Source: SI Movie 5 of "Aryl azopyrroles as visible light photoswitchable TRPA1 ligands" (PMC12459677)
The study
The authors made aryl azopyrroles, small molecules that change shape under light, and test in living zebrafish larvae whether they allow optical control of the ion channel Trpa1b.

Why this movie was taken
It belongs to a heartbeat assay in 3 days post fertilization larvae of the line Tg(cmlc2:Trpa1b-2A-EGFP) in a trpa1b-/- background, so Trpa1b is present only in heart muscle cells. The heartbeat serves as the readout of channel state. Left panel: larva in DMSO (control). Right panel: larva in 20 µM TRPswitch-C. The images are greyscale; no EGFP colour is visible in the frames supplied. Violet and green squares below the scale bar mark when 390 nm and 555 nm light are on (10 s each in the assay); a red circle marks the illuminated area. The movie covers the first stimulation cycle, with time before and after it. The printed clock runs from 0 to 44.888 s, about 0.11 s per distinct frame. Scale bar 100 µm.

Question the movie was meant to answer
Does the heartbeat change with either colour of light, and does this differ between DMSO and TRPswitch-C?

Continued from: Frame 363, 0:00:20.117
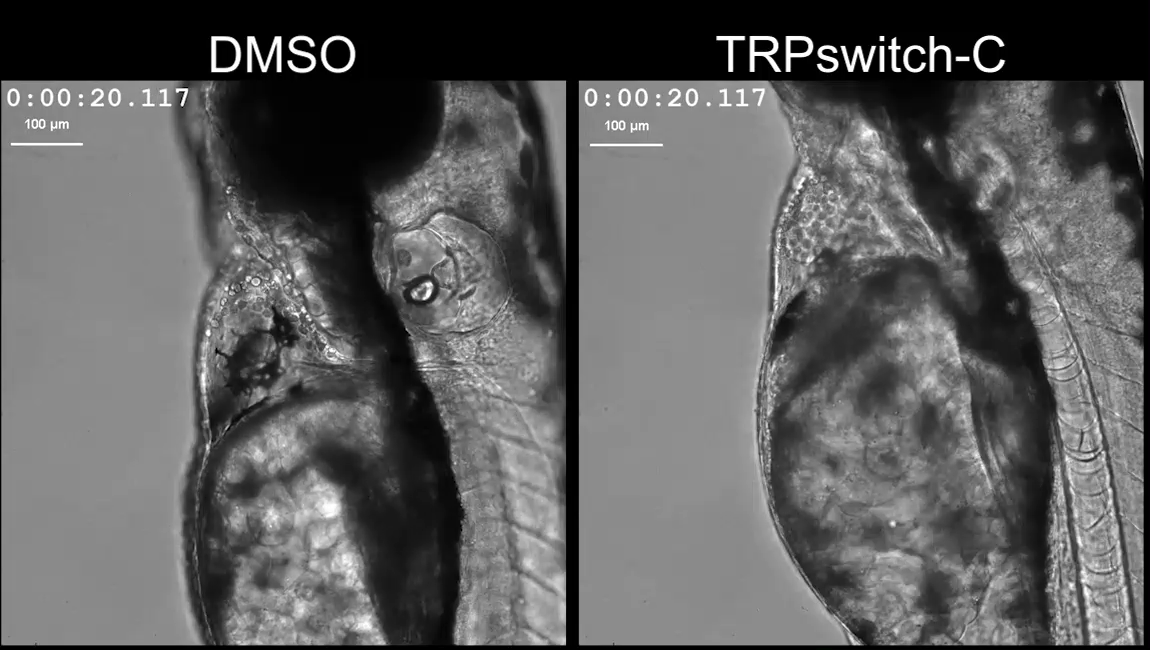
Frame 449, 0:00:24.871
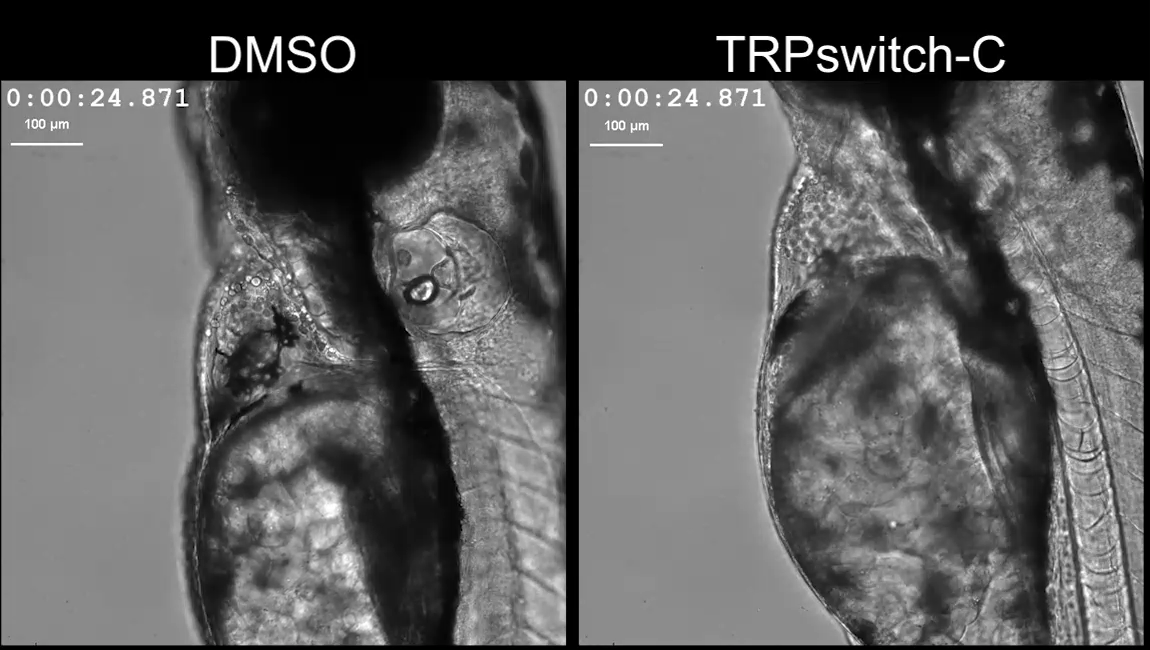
The TRPswitch-C chamber stays arrested through nearly five seconds of darkness, long enough for about nine of its baseline beats, while the DMSO heart keeps beating at about 2.0 per second. The chamber end never advances to the yolk; it only loosens slightly, probably by a few micrometres after about 24 s. Its wall cells are tugged rhythmically because the bordering tissue, probably atrium or inflow, still twitches at about 2.1 per second. Cells in the artery beneath the notochord crawl tailward at about 45-75 µm/s, so these twitches do not restore output; the flow may be weak atrial drive or run-off from elastic vessels.

Arrest therefore does not need continuous violet light. The simplest explanation is that the violet-formed isomer, probably cis, is stable in the dark and keeps Trpa1b conducting, holding the ventricular myocytes too depolarized to cycle. The border rhythm has eased from 2.3 to 2.1 per second, which could mean that the drive on the pacemaker is waning slowly. Slow recovery from calcium overload is still possible. Green light, not yet on, can separate these: prompt recovery would favour a bound isomer that still needs switching off.

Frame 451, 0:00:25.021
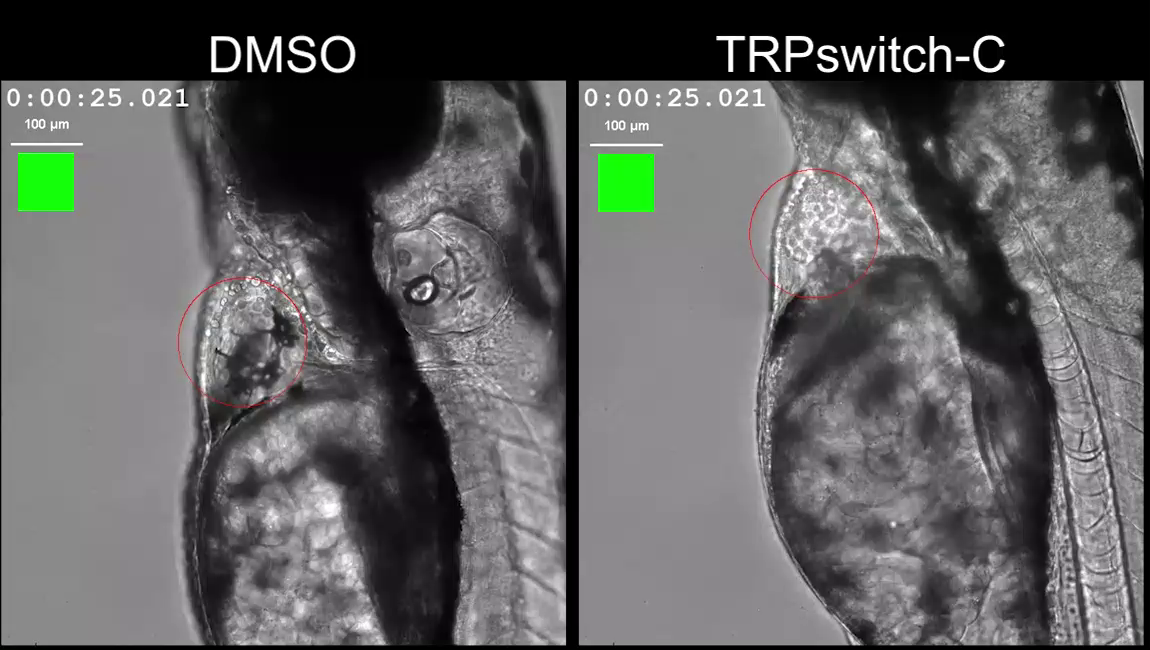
The 555 nm light has just come on over both hearts, probably starting to convert violet-formed TRPswitch-C from cis back to trans, but the TRPswitch-C chamber is still arrested. Its wall cells keep their packing and its end stays drawn back from the yolk; they look brighter only because of the added light. In the same 0.15 s the DMSO heart moves through part of a beat while the ear and yolk stay fixed.

A lack of instant recovery says little. Enough compound must switch for Trpa1b to close, then the myocytes must repolarize, their sodium and calcium channels must recover from inactivation, and excess calcium must be pumped out. Violet light stopped the chamber within about 0.3 s, since opening channels can depolarize a cell quickly. Recovery could reasonably take longer, because it needs most of the current gone and the calcium load reversed. If the chamber starts to refill only now, after five seconds of darkness without one full beat, green light rather than slow spontaneous recovery becomes the likelier cause.

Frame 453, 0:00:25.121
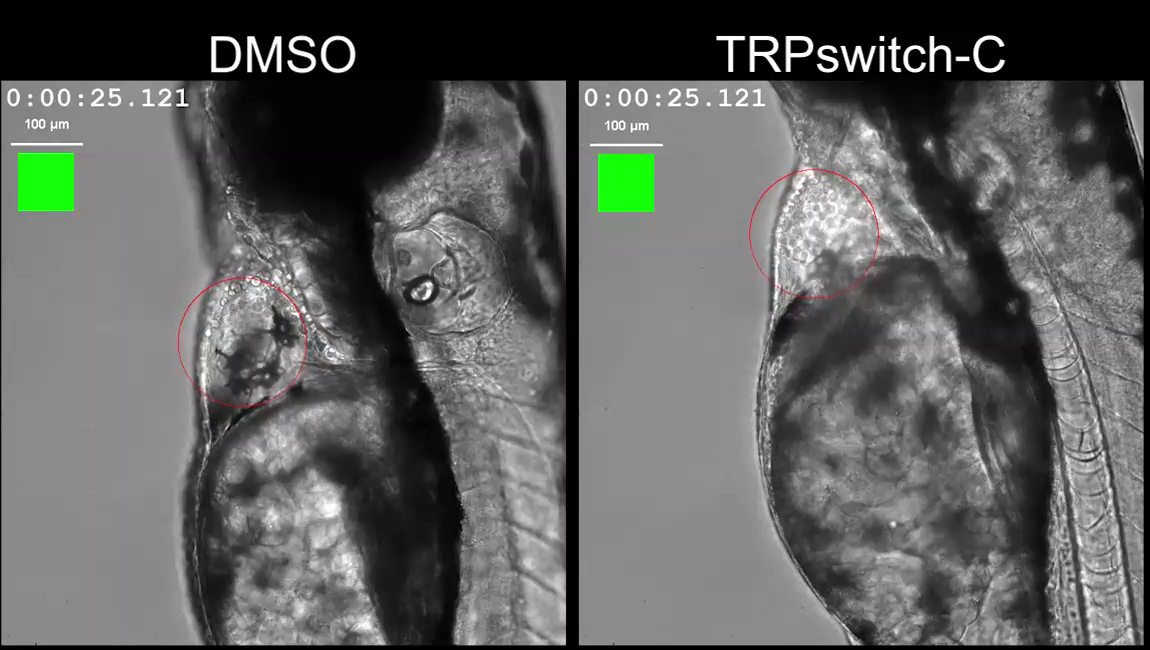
The TRPswitch-C heart is still arrested 0.1 s into the green light. Its cobbled cells keep the same neighbours and the chamber edge stays drawn back from the yolk, with only brightness and sharpness differing. The DMSO heart moves through another part of its beat under the same light, its overlying pigment drawing into a thinner, more open patch while the ear and yolk stay put, so green light does not immediately stop a heart.

This interval is shorter than one normal beat, so it neither supports nor weakens closure of Trpa1b by green light. Recovery probably has a threshold: as the violet-formed isomer is converted, the inward current could fall a long way with nothing to see, until the myocytes repolarize enough for their sodium and calcium channels to become available again. A still heart therefore need not mean an unchanged channel. The first visible sign could be relaxation of the drawn-back chamber or an abrupt first beat.

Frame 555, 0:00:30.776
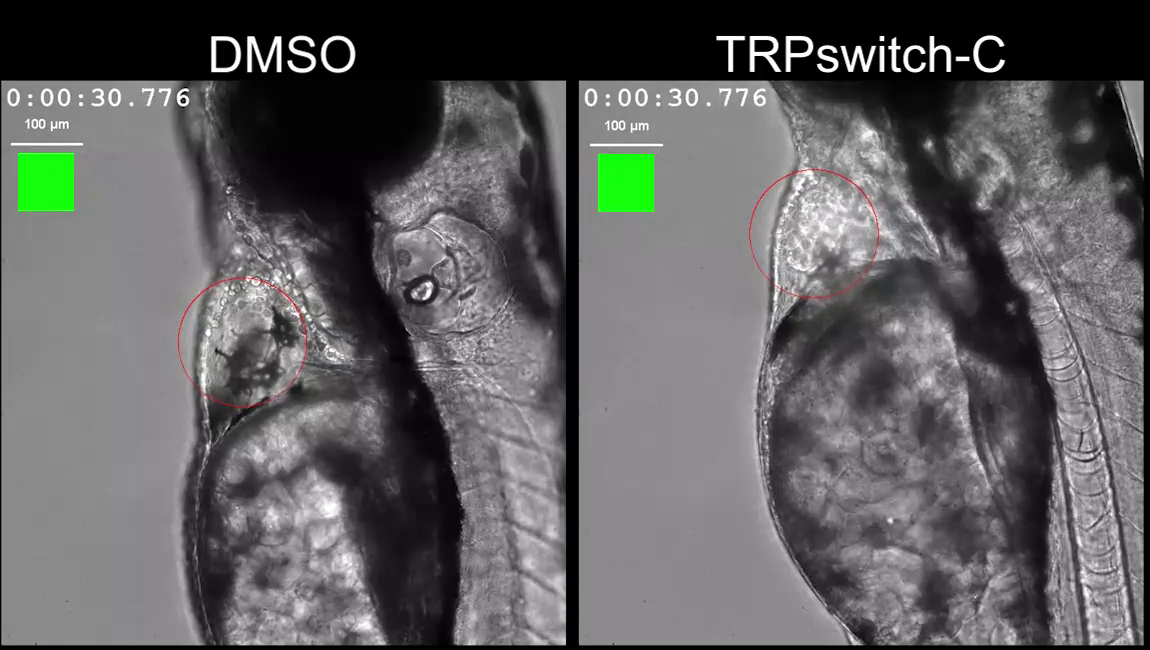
The TRPswitch-C chamber has resumed beating under green light. The border tissue responds first: its twitches, about 0.48 s apart in darkness, slow to intervals of 0.7-0.8 s within the first second or so of green. At about 26.4 s, 1.4 s after light onset, the chamber makes its first clear outward movement. Each of the next beats reaches further, until by about 29 s the end fills back to the yolk, so relaxation returns in steps over four or five beats. Blood in the artery beneath the notochord, followed cell by cell until then, becomes too fast to trace at about 26.5 s, so the first chamber beats already eject blood.

Probably green light converts the bound isomer back, Trpa1b closes, and myocytes repolarize, restoring sodium and calcium channel availability while pumps clear calcium. Slowing of the border rhythm fits the removal of a depolarizing drive on the pacemaker as well. Recovery this soon after five seconds of dark arrest favours photoswitching, though a larva kept dark would be needed to exclude coincidence.

The rhythm, about 1.5 beats per second, is still below the 1.8 baseline. The DMSO heart continues at about 2.1 under the same light.

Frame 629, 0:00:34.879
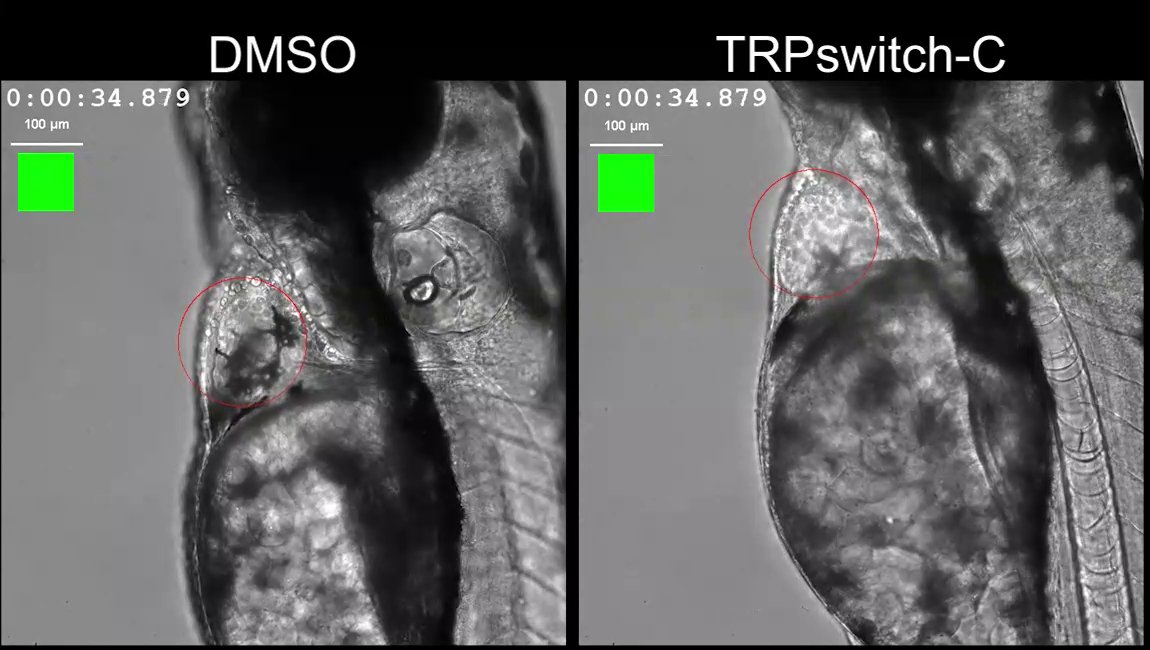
The TRPswitch-C heart beats regularly through the rest of the green pulse, at about 1.5-1.6 beats per second, so its recovery is more than a single twitch. In every cycle the chamber end fills back to the yolk and then draws away, and its wall cells return to the same arrangement at the same phase. Blood in the artery beneath the notochord is again too fast to follow, and the head vessels pulse about as strongly as before stimulation. The DMSO heart also keeps beating beneath its pigment, at about 2.1 per second.

Full extension between contractions shows that the myocytes relax each time, so calcium clearance is working. The rate remains about 15% below this larva's own baseline. Green light rarely converts every azo molecule, so some violet-formed isomer may remain, too little to hold the myocytes depolarized but perhaps enough to alter excitability; pacemaker recovery from the arrest is an equal possibility.

Whether beating needs continued green light is untested until the pulse ends. If it persists in darkness, the closed-channel state is also stable without light.

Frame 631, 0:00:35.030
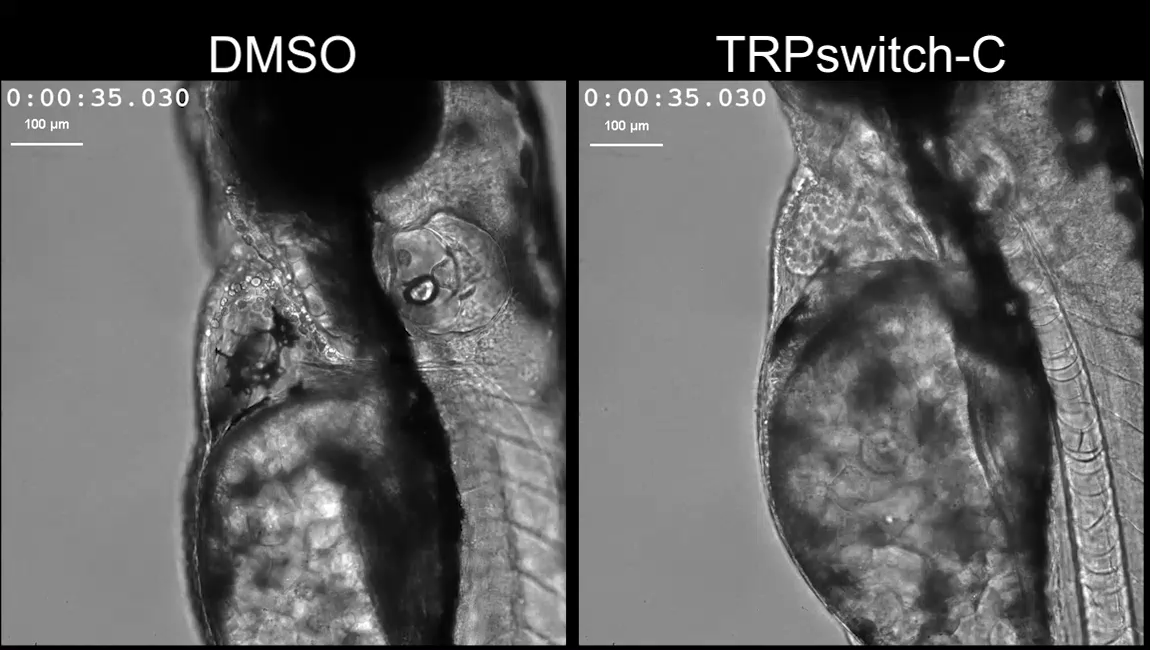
The TRPswitch-C heart is contracting just as the green pulse ends. Its chamber end, close to the yolk at 34.879 s, has drawn back by roughly 25 µm and narrowed 0.15 s later, while the pericardial wall and yolk stay in place. Because the tissue around the chamber holds still, the muscle is shortening, which implies that these myocytes had recovered enough excitability to fire. The cobbled cells crowd together right up to the retracted edge, as they did in earlier beats, which is what shortening wall myocytes would do.

The DMSO heart also changes phase beneath its pigment.

The green light is off in both larvae, but this beat probably began before or as it ended, so it cannot show that rhythm persists in darkness. The drawn-back shape resembles the arrested one; renewed extension within the next half second or so would show that Trpa1b is not holding the muscle contracted again.

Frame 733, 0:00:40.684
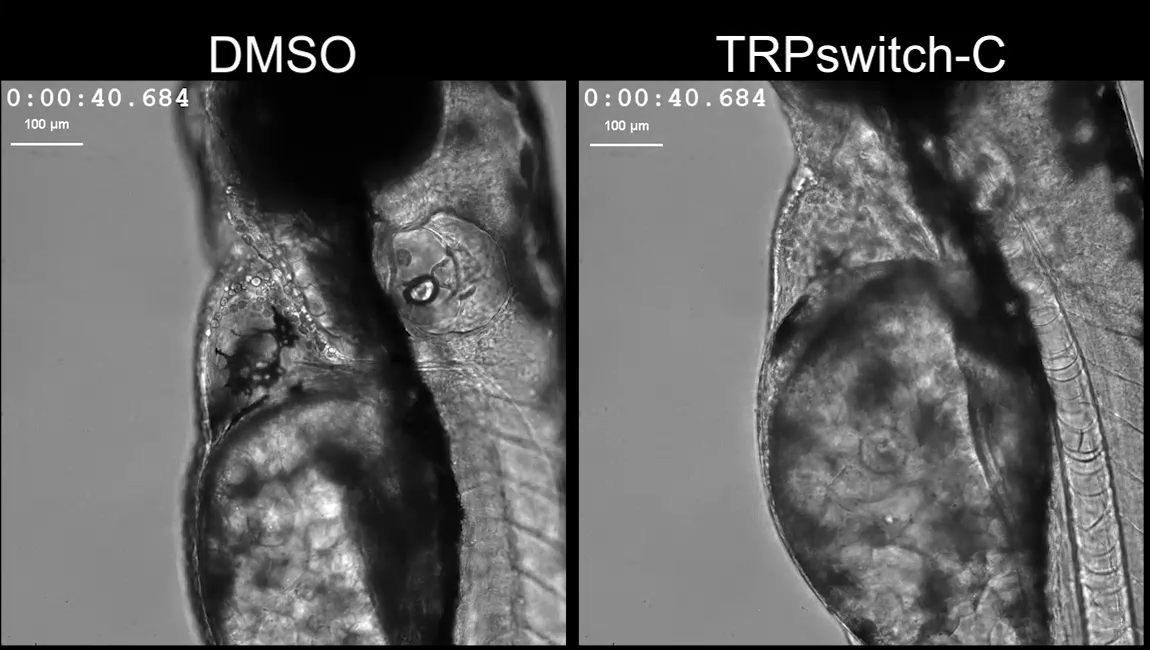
The TRPswitch-C heart keeps beating in darkness after the green pulse. The contraction at light-off is followed by normal refilling about 0.3 s later, and the chamber then cycles regularly at about 1.7 beats per second through 40.7 s, reaching the yolk in each beat. Its rate has risen from about 1.55 under green light, so recovery continues without any light, though it stays below the 1.8 baseline. Arterial flow beneath the notochord remains too fast to follow. The DMSO heart also keeps beating, back at about 2.0 per second from about 2.1 during either light.

Darkness after violet left the treated chamber still, whereas darkness after green leaves it beating. The heart's state therefore follows the last colour received, as expected if both isomers last for seconds without light: one, probably cis, keeping Trpa1b open, the other letting it close. Myocytes can then repolarize and refill their calcium stores each beat.

The small rise in the DMSO rate under both colours is probably a mild effect of light or warmth, or a timing effect of the recording, and is far too small to resemble arrest.

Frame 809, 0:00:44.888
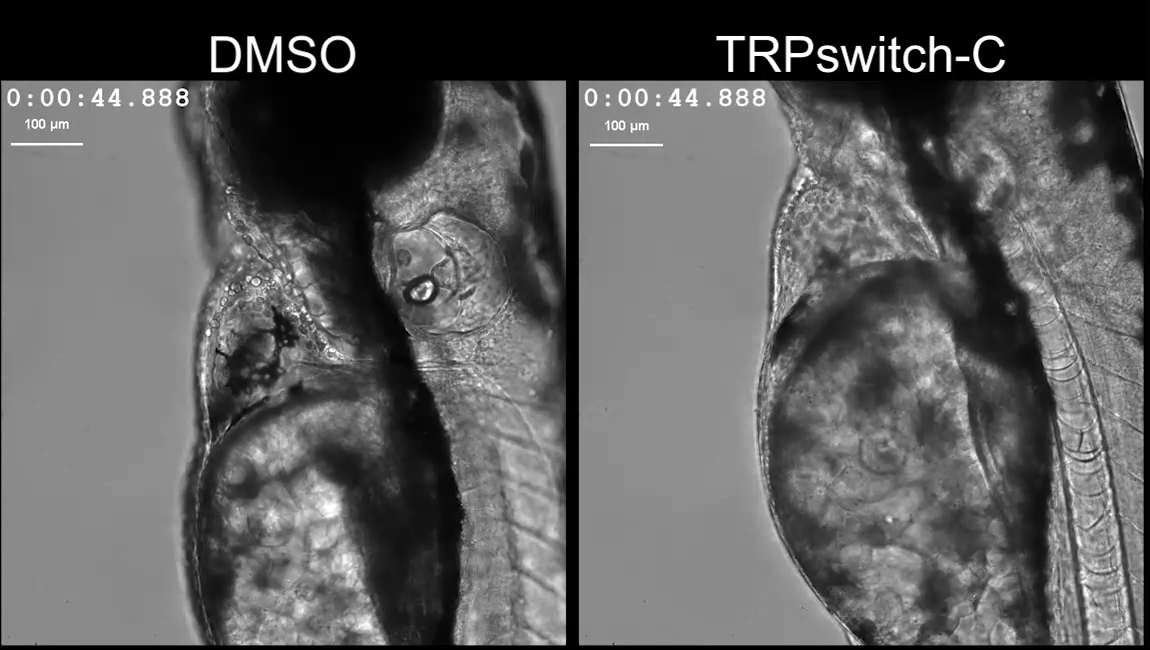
The TRPswitch-C heart keeps beating to the end of the movie, almost ten seconds into darkness after green and twice as long as its chamber stayed still in darkness after violet. It holds about 1.7 beats per second, with the chamber end reaching the yolk and drawing back in every cycle, while the yolk and notochord stay fixed. The rate is steady and about 5% below this larva's baseline, so contraction and relaxation have recovered almost fully and pacing slightly less so. The DMSO heart beats at about 2.0 per second, as before stimulation.

Repeated filling and emptying means the myocytes keep repolarizing and clearing calcium without light. Probably the green-formed isomer, mostly trans, leaves too little Trpa1b current to hold them depolarized, and does not revert to the active form over this time.

One cycle in one larva per condition shows reversible, compound-dependent arrest of the chamber. Attributing it to Trpa1b needs treated larvae lacking the channel, and repeatability needs further cycles.

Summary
Pacemaker cells normally drive the atrium and then the ventricle, and each myocyte must repolarize and clear calcium before its next beat. Here the myocytes also carry Trpa1b, a calcium-permeable cation channel.

Before stimulation (0-10 s) the TRPswitch-C heart beat at about 1.8 per second and the DMSO heart at about 2.0, so the compound's dark state did not stop the heart. When 390 nm light came on (10.0 s), the treated chamber, probably the ventricle, finished one contraction by about 10.3 s and did not refill. It retracted about 10 µm further over the pulse and stayed stopped through nearly five seconds of darkness. Tissue at its dorsal and yolk-side border, probably atrium or inflow, kept twitching at 2.3 and later 2.1 per second, while blood in the artery beneath the notochord slowed to about 50 µm/s. Under 555 nm light (from 25.0 s) the border rhythm slowed, the chamber moved again at about 26.4 s, fast arterial flow returned at about 26.5 s, and filling recovered by about 29 s. Beating continued at 1.5-1.6 per second, then at about 1.7 through darkness to 44.9 s.

Probably the violet-formed isomer opens Trpa1b, and the inward current holds the myocytes depolarized and contracted. Green light probably converts it back, letting channels close. Voltage, calcium and channel current were not recorded.

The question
The heartbeat changes with light in the TRPswitch-C larva: violet stops the main visible chamber within one beat and green restores it. The DMSO heart never stops; it beats at about 2.0 per second in darkness and about 2.1 under either colour, a small rise that may be light, warmth or recording timing. The contrast is clearest between the extended chamber at 10.008 s, the chamber held drawn back from about 10.3 to 26.4 s, and the full cycles from about 29 s on. Continued beating to 44.888 s shows that recovery outlasts the green light.

The arrest is not of the whole heart, because a smaller, faster rhythm persists at the chamber's border. The movie answers only partly on chamber coordination, since the atrium is not cleanly seen. It does not prove that Trpa1b is responsible, and one cycle in one larva per condition cannot establish repeatability.

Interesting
1. The chamber stopped contracted, its wall cells rounded and its end retracted 10-15 µm beyond a normal contraction. Sustained calcium entry may hold the muscle in contracture; an unfilled chamber could also shrink. Confidence is moderate. In zebrafish hearts a cation channelrhodopsin caused arrest together with raised calcium [PMC10435232]. Calcium and voltage imaging would test this.

2. The border tissue sped up from 1.8 to 2.3 per second during arrest and slowed when green light came on. A modest inward current may drive the pacemaker faster while a larger one locks the ventricle; alternatively the light circle covered this tissue incompletely. I am confident in the rhythm, less so in its source. Imaging labelled atrium and ventricle, and lighting each alone, would test it.

3. Stopping took about 0.3 s but restarting took 1.4 s, and full filling about 4 s. Opening channels can depolarize a cell quickly, whereas recovery needs most channels closed, inactivation lifted and calcium cleared; slower photoconversion by green light could also contribute. Confidence is moderate. Varying green intensity while recording current would separate these.

4. The front of the yolk beside the heart changed shading during arrest and returned to baseline after recovery, while the yolk centre looked the same in darkness before and after violet. This makes a roll or focus shift less likely; blood backing up at the inflow may explain it. Confidence is low. Tracking labelled red blood cells would test it.

